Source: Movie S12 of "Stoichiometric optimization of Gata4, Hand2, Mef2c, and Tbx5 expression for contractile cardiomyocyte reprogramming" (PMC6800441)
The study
The authors try to turn mouse embryonic fibroblasts directly into cardiomyocyte-like cells by forcing expression of heart transcription factors from retroviruses. They compare single vectors that carry three factors (Mef2c, Gata4, Tbx5) or four (the same plus Hand2, at different positions), which changes the relative protein levels.

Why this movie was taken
It is one of two example movies (S11-S12) for the three-factor vector M-G-T, in a set that also covers two four-factor vectors. The cells are fibroblasts from wild-type mice, cultured after transduction in induction medium with Tgf-β inhibitors and filmed live at day 18 post-transduction with a 20X objective. It is a single greyscale panel; no fluorescent marker is described for this movie, and the image looks like transmitted light (probably phase contrast, not stated). No clock, scale bar or label is visible in the frames supplied; the frame interval is not given. Many of the file's frames are repeats (about 45 distinct out of 335).

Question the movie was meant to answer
Do any cells in this field show spontaneous movement, and if so where, how far and with what rhythm?

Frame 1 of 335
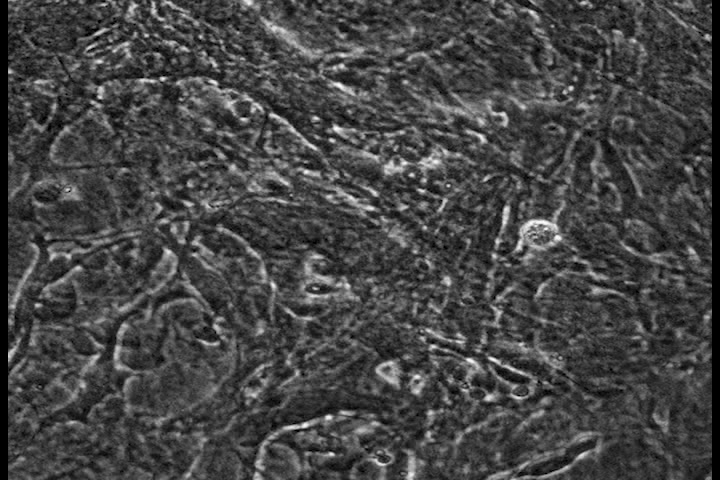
The culture is a crowded sheet of mouse embryonic fibroblasts, 18 days after a retrovirus delivered Mef2c, Gata4 and Tbx5 on one transcript. In other reprogramming work, these factors switch on sarcomere, ion-channel and calcium-handling genes, and a higher Mef2c level relative to the other two helps; Tgf-β inhibitors hold back the competing myofibroblast programme. A cell that gets far enough can beat unprompted: its membrane depolarises, calcium enters and triggers more release from the sarcoplasmic reticulum, troponin binds that calcium, sarcomeres shorten, and pumps clear the calcium so the cell relaxes. The movie tests whether any cell here completes that chain.

The population looks mixed, as expected when conversion is partial. Broad, flat cells with sharp borders lie in the left and lower parts, while elongated, aligned cells and processes run diagonally through the centre, overlapping around a granular, refractile patch. One rounded, bright cell beside them is probably dying or loosely attached. Elongation does not prove cardiac identity, since fibroblasts also align when crowded, and I can make out no striations. A single frame cannot show beating; the test is repeated shortening and return to the same position, with neighbours perhaps tugged passively.

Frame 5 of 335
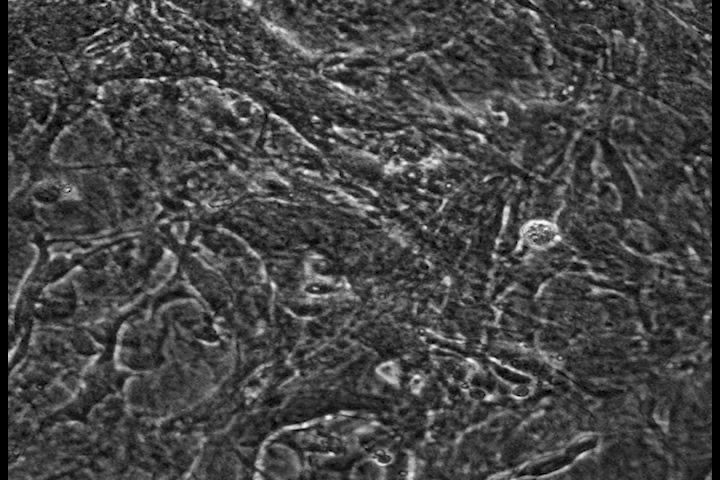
No cell clearly contracts over this interval. The granular patch, the small refractile spots beside it, the rod-like process and the rounded cell all hold their positions and spacing, so nothing measurable shortens or pulls on its neighbours. The fine texture does shift among the elongated cells just above the patch, where a dark diagonal strip becomes more distinct. Similar shifts appear in scattered broad cells elsewhere without their borders moving. A slight thickness change in a cell could do this, but so could image processing or focus, so I would not call it a twitch.

Stillness here says little about conversion. With so many repeated frames, this step may contain only one or two new images and could fall between beats, when a cardiomyocyte-like cell would be relaxed, with cytosolic calcium low. Partly converted cells may also express cardiac genes yet stay quiescent. The aligned central cells remain worth watching, but only as a guess.

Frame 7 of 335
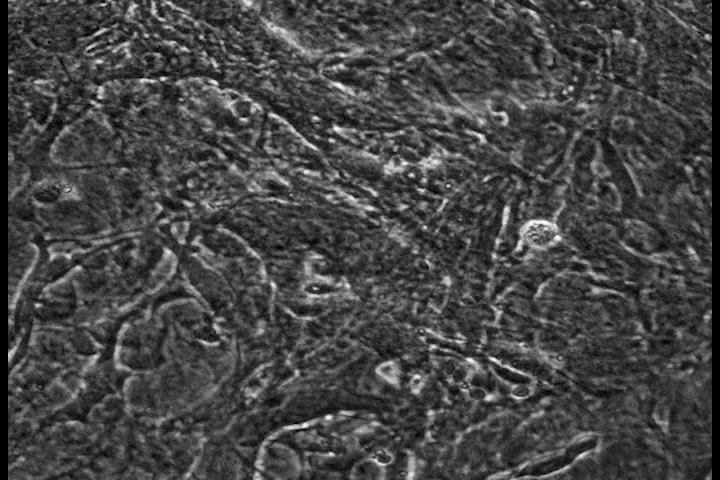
The first twitches appear, in two places away from the granular patch. The upper part of the thick left border of a broad, flat cell in the lower-left group jumps inward, toward that cell's own interior, by a little under 2% of the rounded cell's width. In the same new image, strands of the aligned bundle toward the top left shift along their length by a similar amount. The rod-like process and the rounded cell's outline do not follow, so this is local pulling rather than the whole field moving.

A quick, local jerk is what sudden sarcomere shortening after a calcium rise would give. The broad cell's interior and far border stay put, so its edge may be pulled by a thin cell in the gap beside it rather than by its own contraction; that is a guess. One displaced image is not yet a beat, which needs a return to rest and a repeat.

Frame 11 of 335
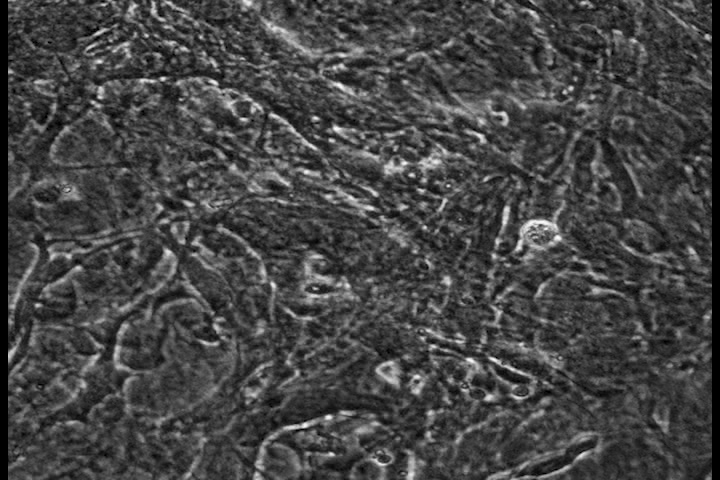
Both sites that jumped now relax. The broad lower-left cell's border slides back most of the way to where it began, and the strands toward the top left return fully, so each has made one small out-and-back movement. Displacement followed by recovery within one or two new images fits a brief contraction followed by calcium removal better than crawling, which would not reverse so quickly.

Movement also shows elsewhere. A strand at the lower margin of the aligned bundle shifts slightly along its length, and so do the thin processes meeting at the upper end of the broad-cell group, by just over 1% of the rounded cell's width. These could be twitches of other cells or passive tugging by a neighbour. The granular patch and the lens-shaped structure keep their places. A repeat at the same sites is needed before a single recovery can be called beating.

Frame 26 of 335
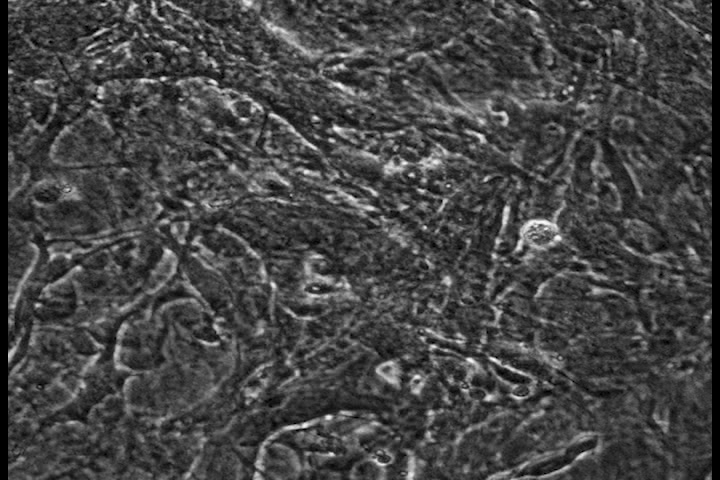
The broad lower-left cell rests through this longer step, its border back at its starting place, while other sites move. The junction of thin processes at the upper end of the broad-cell group shifts, recovers and shifts again by the end, each time in the same direction and by about 1% of the rounded cell's width. The strand at the bundle's lower margin has returned to rest. Early on, the edge of a cell across the gap from the broad cell also moves briefly and returns, so the earlier jerk may have travelled along that gap.

Different places moving at different moments argue against drift or a whole-field fault. They would fit several small contractile cells, each with its own rhythm, or one cell tugging attached neighbours; organelle movement could explain the weakest shifts. The rounded cell and the lens-shaped structure stay put, and no border advances steadily, so crawling is too slow to register.

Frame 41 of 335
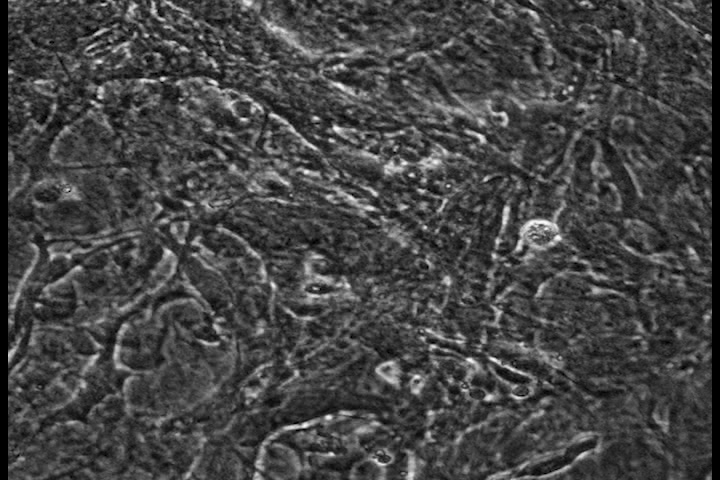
The broad lower-left cell's border twitches a second time, which makes repeated contraction at this place much more credible. After a long rest the same upper stretch of border jumps inward again, by just over 2% of the rounded cell's width, and by the end it is about halfway back. The delay since the first jump is about 30 file frames, or ten new images. As it recovers, the lower border and the cell edges across the gap shift, so tension is reaching attached neighbours.

The strands toward the top left move in the same image as the border, as they did the first time, and take up nearly the same displaced arrangement. The two sites could be electrically or mechanically linked, or coincide by chance. The strand at the bundle's lower margin also makes a small out-and-back shift. The rounded cell's outline, the patch's main mass and the rod-like process do not move, so the field itself is steady.

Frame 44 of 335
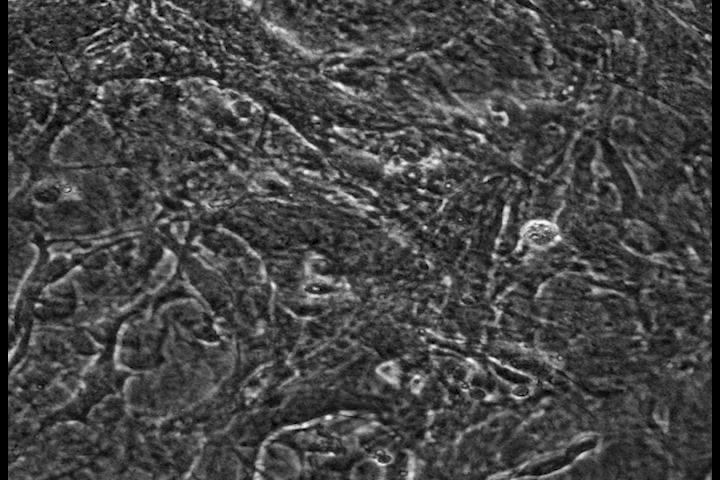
The broad lower-left cell's border completes its recovery and is back at rest, ending the second twitch. At the same time cell edges farther along the gap, toward the corner of the field, shift by about 1.5% of the rounded cell's width. Movement has thus passed from the border to its neighbours and then onward, as expected if tension spreads through attached cells; a contraction travelling along a thin cell in the gap would look the same.

A second site joins in. A fine strand at the granular patch's edge, on the side of the rounded cell, loses its upper end and leaves its resting position. The fine stripes seen midway are alternate lines from the images before and after, so they record a real change of position. The patch's main mass, the refractile spots and the rod-like process stay put. A weak twitch of a cell beside the patch is plausible, but granules moving within it would also fit.

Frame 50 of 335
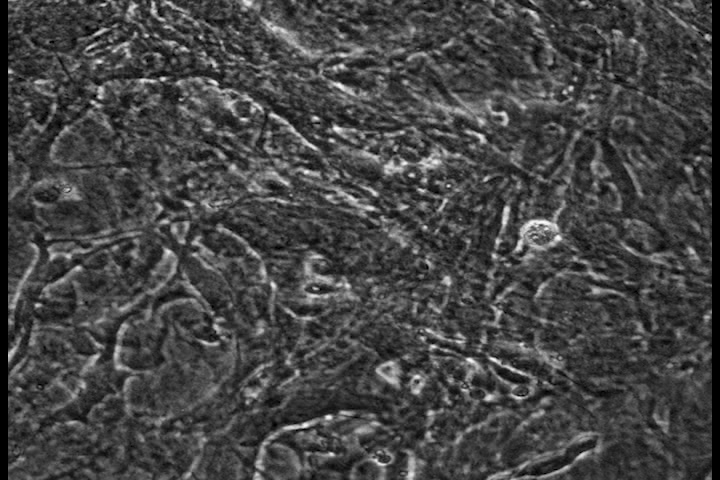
The strand at the granular patch's edge returns to its continuous resting shape and then shifts again, so this site now shows both a reversal and a repeat. The second shift resembles the first: the strand's upper end breaks up while the patch's main mass stays in place. Repeated quick changes at one fixed spot are what a weakly contracting cell would give, though a mobile granule beside the strand could also do it.

The junction of processes at the upper end of the broad-cell group jumps once more at the end, in the same direction as before and by about 1.5% of the rounded cell's width. The broad lower-left cell's border rests throughout. The sites therefore do not all fire together, which would fit separate cells with separate pacing. The two refractile spots look sharper and shift only slightly, too little to interpret, and the lens-shaped structure is still.

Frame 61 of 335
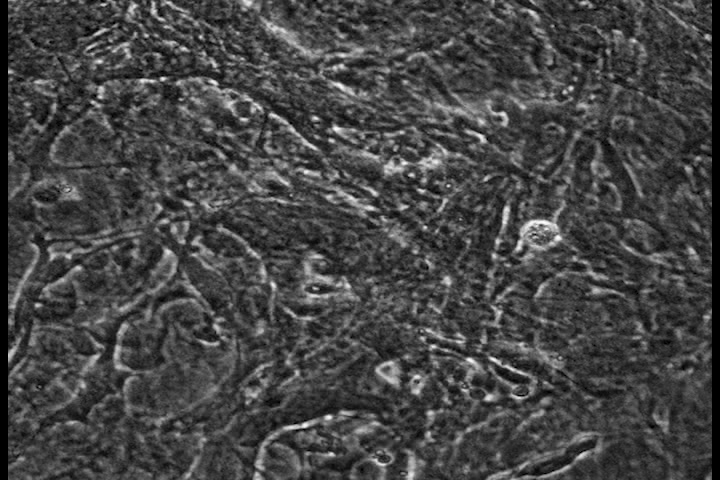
Several small twitches come and go within this interval. The strand at the granular patch's edge and the junction of processes by the broad cells both return to rest at the start. The strand at the bundle's lower margin then shifts along its length and recovers, its third such movement, each about 20 file frames after the last.

The broad lower-left cell's border next makes a weak inward movement, only about a third as large as its previous jump, and settles again. The cell edge across the gap moves with it, so this is probably a feeble beat rather than noise. Unequal strength would fit incomplete calcium release or few organised sarcomeres, but nothing here reports calcium.

The slanting process below the patch looks slightly more continuous at its upper end. Nothing beside it is pulled, and the texture of the whole sheet is refreshed at the last image, so that is neither outgrowth nor a twitch.

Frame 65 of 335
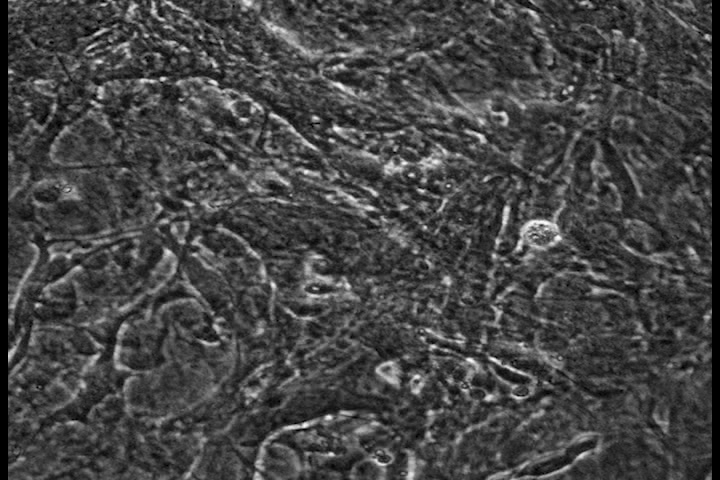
The sheet stays at rest, with no cell shortening and recovering over this brief step. In the central aligned cells, the granular patch, the two refractile spots beneath it and the slanting process keep their spacing. The rod-like process and the rounded cell do the same, so there is no sign of tension being passed to neighbours. The process's upper end looks no longer than before, which gives no support to outgrowth.

A tiny dark horizontal mark appears at the end of this step beside a small bright spot among the elongated cells, up and to one side of the patch. The spot itself does not shift, so the mark is more likely a video-line fault than a moving organelle or a twitch.

If partly converted cells lie here, they could be between beats or lack coordinated calcium release. So short a sample adds little to either reading.

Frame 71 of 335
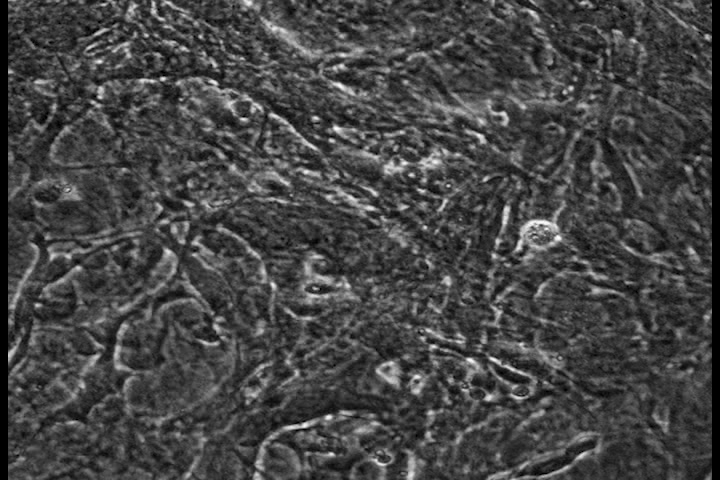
Two or three small sites move while the broad lower-left cell's own border rests. The strand at the granular patch's edge is displaced early in the step and still displaced at the end, its upper end broken up as in its earlier shifts. The junction of processes at the upper end of the broad-cell group jumps again in its usual direction, by more than 1% of the rounded cell's width. At the same moment a cell edge across the gap from the broad cell shifts, without any preceding jump of the broad cell's border.

That last point suggests that the neighbour can move independently, so more than one contractile source may lie in this group; this is a guess. The lens-shaped structure and the rounded cell's outline are still, which rules out drift.

The small dark mark among the elongated cells fades while the bright spot beside it holds still, so it is not a moving organelle.

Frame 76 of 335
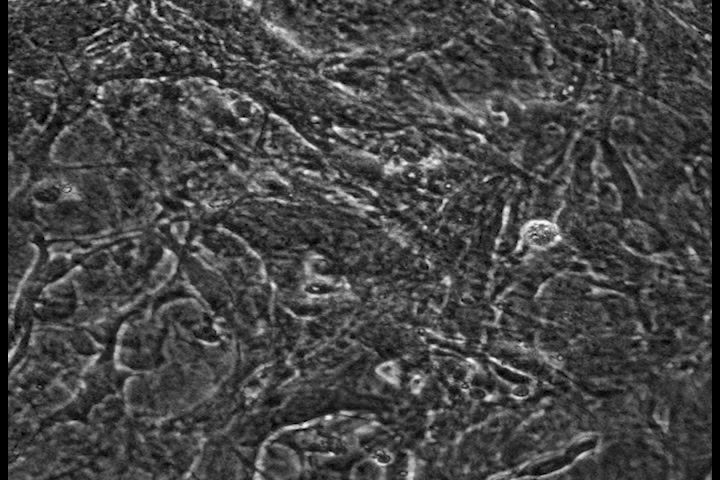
The strands of the aligned bundle toward the top left twitch for the third time. At the end of the step they jump along their length by about 1.5% of the rounded cell's width and take up almost exactly the displaced arrangement reached in the two earlier jumps. Returning to one displaced state, with rest between, is characteristic of a contraction working against fixed attachments and is hard to get from wandering organelles. This jump comes about 39 file frames after the last, against 30 before it, so the rhythm is uneven.

The broad lower-left cell does not move this time, so the two sites are not tightly coupled. At the granular patch, the edge strand returns to its continuous shape and then begins to change again; the stripes on the way are alternate lines from its displaced and resting positions. The junction of processes relaxes. The refractile spots, the slanting process and the rounded cell keep their places.

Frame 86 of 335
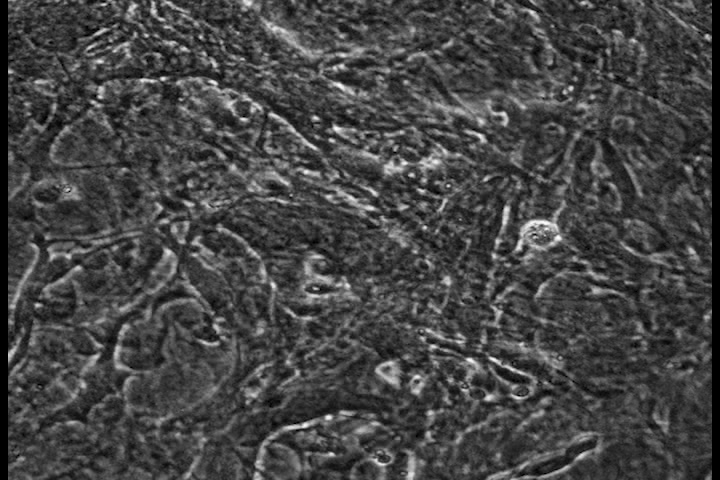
The broad lower-left cell's border makes its largest jump so far at the end of this step. The same upper stretch moves inward by about 3% of the rounded cell's width, in the same direction as before, about 30 file frames after the weak movement and 49 after the last strong one. The cell's interior and far border do not follow. A local contractile element at this edge, or a thin cell pulling on it, therefore still seems likelier than shortening of the whole broad cell.

Earlier in the step the strands toward the top left return to rest, which completes their third twitch. The strand at the bundle's lower margin makes another brief out-and-back shift, its fourth, after a somewhat longer pause than before.

Near the granular patch, the fine line above the slanting process sharpens without anything beside it being pulled, so it is probably a change in contrast and not contraction.

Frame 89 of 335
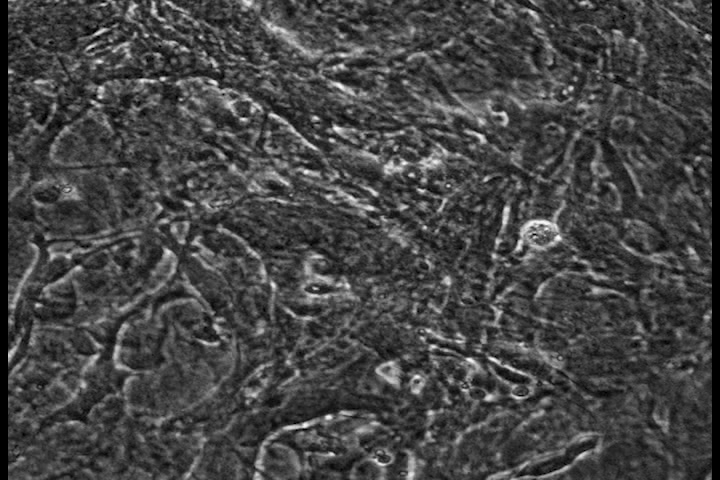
The broad lower-left cell relaxes from its largest twitch. Its border slides back most of the way to rest within one new image. The fine stripes seen midway are alternate lines from the displaced and recovering positions, so they record real travel and not a video fault. While the upper border recovers, the lower border and the cell edges across the gap move, repeating the order seen after the second jump: upper border first, then the neighbours. That repeat makes transmitted tension the best reading, although a contraction travelling along a thin cell in the gap would look similar.

The inward jump and the return each take only about one or two new images. In a cardiomyocyte that would be force falling as calcium is pumped back into its store; no calcium signal is available here to show it.

In the aligned bundle, the long refractile edge beside the ring-shaped inclusion is also shifted slightly, while the granular patch's main mass stays put.

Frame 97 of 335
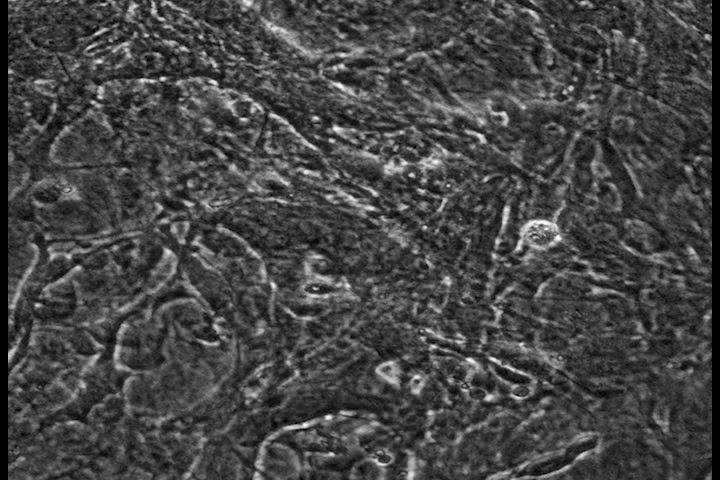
The broad lower-left cell's border settles fully and then rests, so the twitch just seen was a complete out-and-back movement. Soon after, a cell edge farther along the gap shifts and returns, again lagging behind the border.

Elsewhere, thin processes at the upper end of the broad-cell group move by about 1.5% of the rounded cell's width and largely recover, and a small structure at the edge of the flat area below the aligned cells shifts and returns in the same image. Neither coincides with a jump of the broad cell's border, so they may belong to other weakly active cells or be ordinary organelle movement. The lens-shaped structure and the rounded cell's outline do not move.

The small dark mark among the elongated cells is visible again beside its unmoving bright spot and still fits an image fault.

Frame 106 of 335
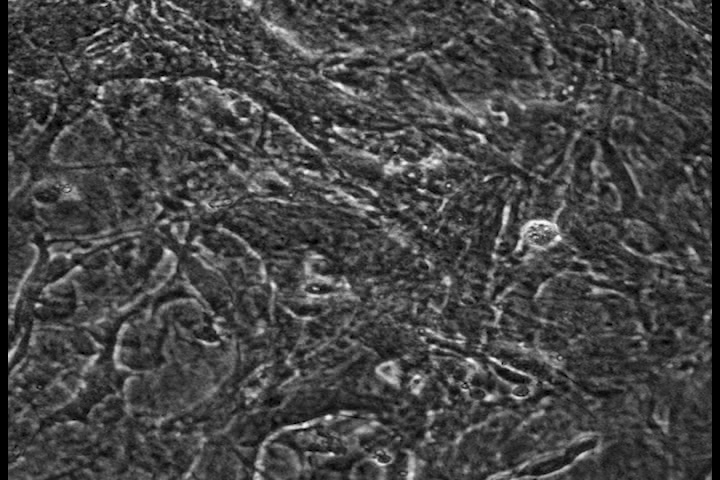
The broad lower-left cell's border twitches again, about 18 file frames after its largest jump. The same stretch moves inward by a little over 2% of the rounded cell's width, reaches an almost identical displaced shape, and is two-thirds of the way back by the end. The stripes just beforehand are lines from its resting and displaced positions. As it recovers, the lower border and the cell edges across the gap move once more, the same order as after earlier jumps. This is now a recurring, reversible, local movement, best read as weak spontaneous beating, with uneven intervals.

Other sites are active too. The strand at the granular patch's edge shifts and returns. At the end, the long refractile edge beside the ring-shaped inclusion, strands toward the top left and the junction of processes are all displaced in the same image. That fits a pull spreading through the aligned bundle, or several cells contracting nearly together; the movie cannot separate these.

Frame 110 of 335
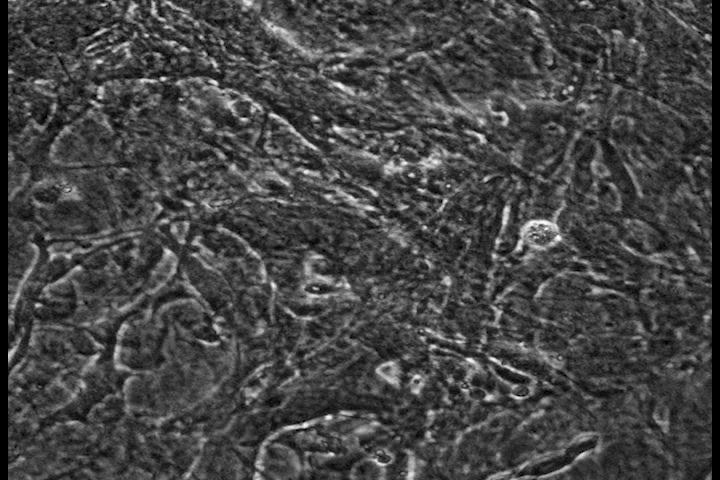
The sites displaced at the end of the last step now relax. The broad lower-left cell's border returns completely to rest, ending its latest twitch. The junction of processes comes back almost fully, and the long refractile edge beside the ring-shaped inclusion recovers most of the way. Recovery to the same positions, without net creep, is what elastic attachments give when contraction ends.

One small site moves the other way. The strand at the bundle's lower margin is displaced again in its usual direction, its fifth shift, about 30 file frames after the fourth. Its spacing, first about 20 and then about 30 frames, makes it the steadiest of the weak sites, but its travel is only about 1% of the rounded cell's width. The granular patch's main mass and the lens-shaped structure stay put.

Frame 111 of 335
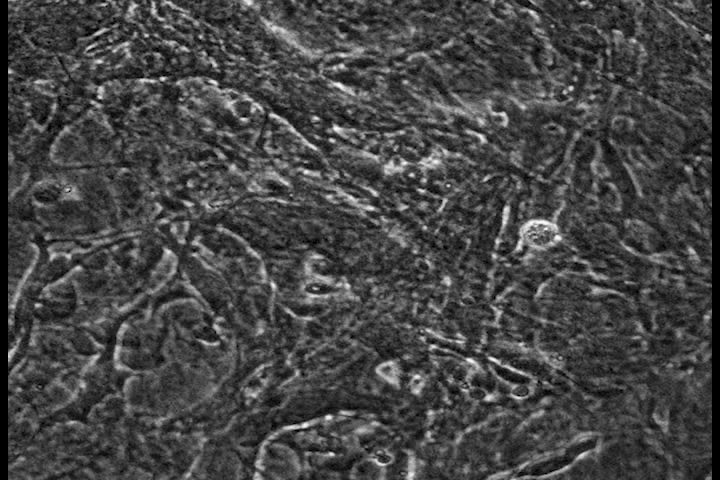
This step reports nothing new about the cells, because the clip starts again. The image now shown is identical to the very first one, down to its fine texture, so the sheet-wide change is a jump back in time and not a response of the cells. The small shift of the strand at the bundle's lower margin disappears here for that reason and cannot be counted as a relaxation.

The broad lower-left cell's border sits in its resting place, which is where it was at the start of the recording and also where it had just returned. Beats must therefore be counted within the single pass that ends here: four clear movements and one weak one at that border, plus smaller recurring shifts in the aligned bundle, at the patch's edge and at the junction of processes.

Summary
Mef2c, Gata4 and Tbx5 can start a cardiac programme in fibroblasts, but a cell beats only once excitation, calcium release, sarcomere shortening and calcium removal are linked. Most of this sheet stays still. Against that still background, a few small places make quick, local, reversible movements that recur.

The clearest is the thick left border of a broad cell in the lower-left group. It jumps inward at frames 7, 37, 86 and 104, and weakly at 56, returning to rest each time within about one to three new images. After the stronger jumps at 37, 86 and 104, the lower border and cell edges across the gap move one new image later, so tension appears to pass to neighbours. Strands of the aligned bundle toward the top left jump at 7, 37 and 76 into nearly the same displaced shape. Weaker sites are a strand at the bundle's lower margin, the granular patch's edge and a junction of thin processes. The fine stripes seen at some moments are lines from two successive images, so they mark real movement.

The recording is one pass of about 110 frames (38 distinct images) shown three times; frame 111 is identical to frame 1, and later frames add no new beats.

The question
Yes: the field shows weak, local, spontaneous movement that is best read as beating, which is also how the authors describe their examples. Where: chiefly the lower-left broad cell's border and the upper-left strands. How far: at most about 3% of the rounded cell's width (frame 86), with most sites moving 1-2%; there is no scale bar, so no absolute size. Comparable structures in still parts of the field move less than about 0.7% by the same measure.

Rhythm: uneven. The border's strong jumps are 30, 49 and 18 file frames apart; counting the weak one, 30, 19, 30 and 18. The bundle-margin strand shifts at 11, 31, 52, 80 and 110. If the file plays in real time at about 30 frames per second, which is not stated, these intervals are roughly 0.6-1.6 seconds. The sites sometimes coincide (7, 37) but mostly do not, so the sheet does not beat as a unit. The movie cannot show which cell generates the force, nor calcium or sarcomeres. The other three-factor example (S11) moves on the same small scale; single chosen fields cannot rank vectors.

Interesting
First, the border moves while the broad cell's interior and far side stay still (86, 104). A thin contractile cell in the gap may be pulling it. The movement is secure; its source is a guess. Staining this spot for troponin T and α-actinin, or filming it with a calcium indicator, would identify the cell. In other reprogrammed cells an L-type calcium-channel blocker slows calcium transients (PMC4579788), so nifedipine should reduce these jumps if they are beats.

Second, the border and upper-left strands jump in the same image twice (7, 37), then separate (76, 86). Weak electrical coupling, a shared mechanical pull or chance could explain this. Faster recording with calcium imaging, with and without a gap-junction blocker, would tell.

Third, the rounded, bright cell keeps its outline while the granules inside it shift gradually through the pass. It could be dying, dividing or merely loosely attached. Annexin V and longer imaging would separate these.

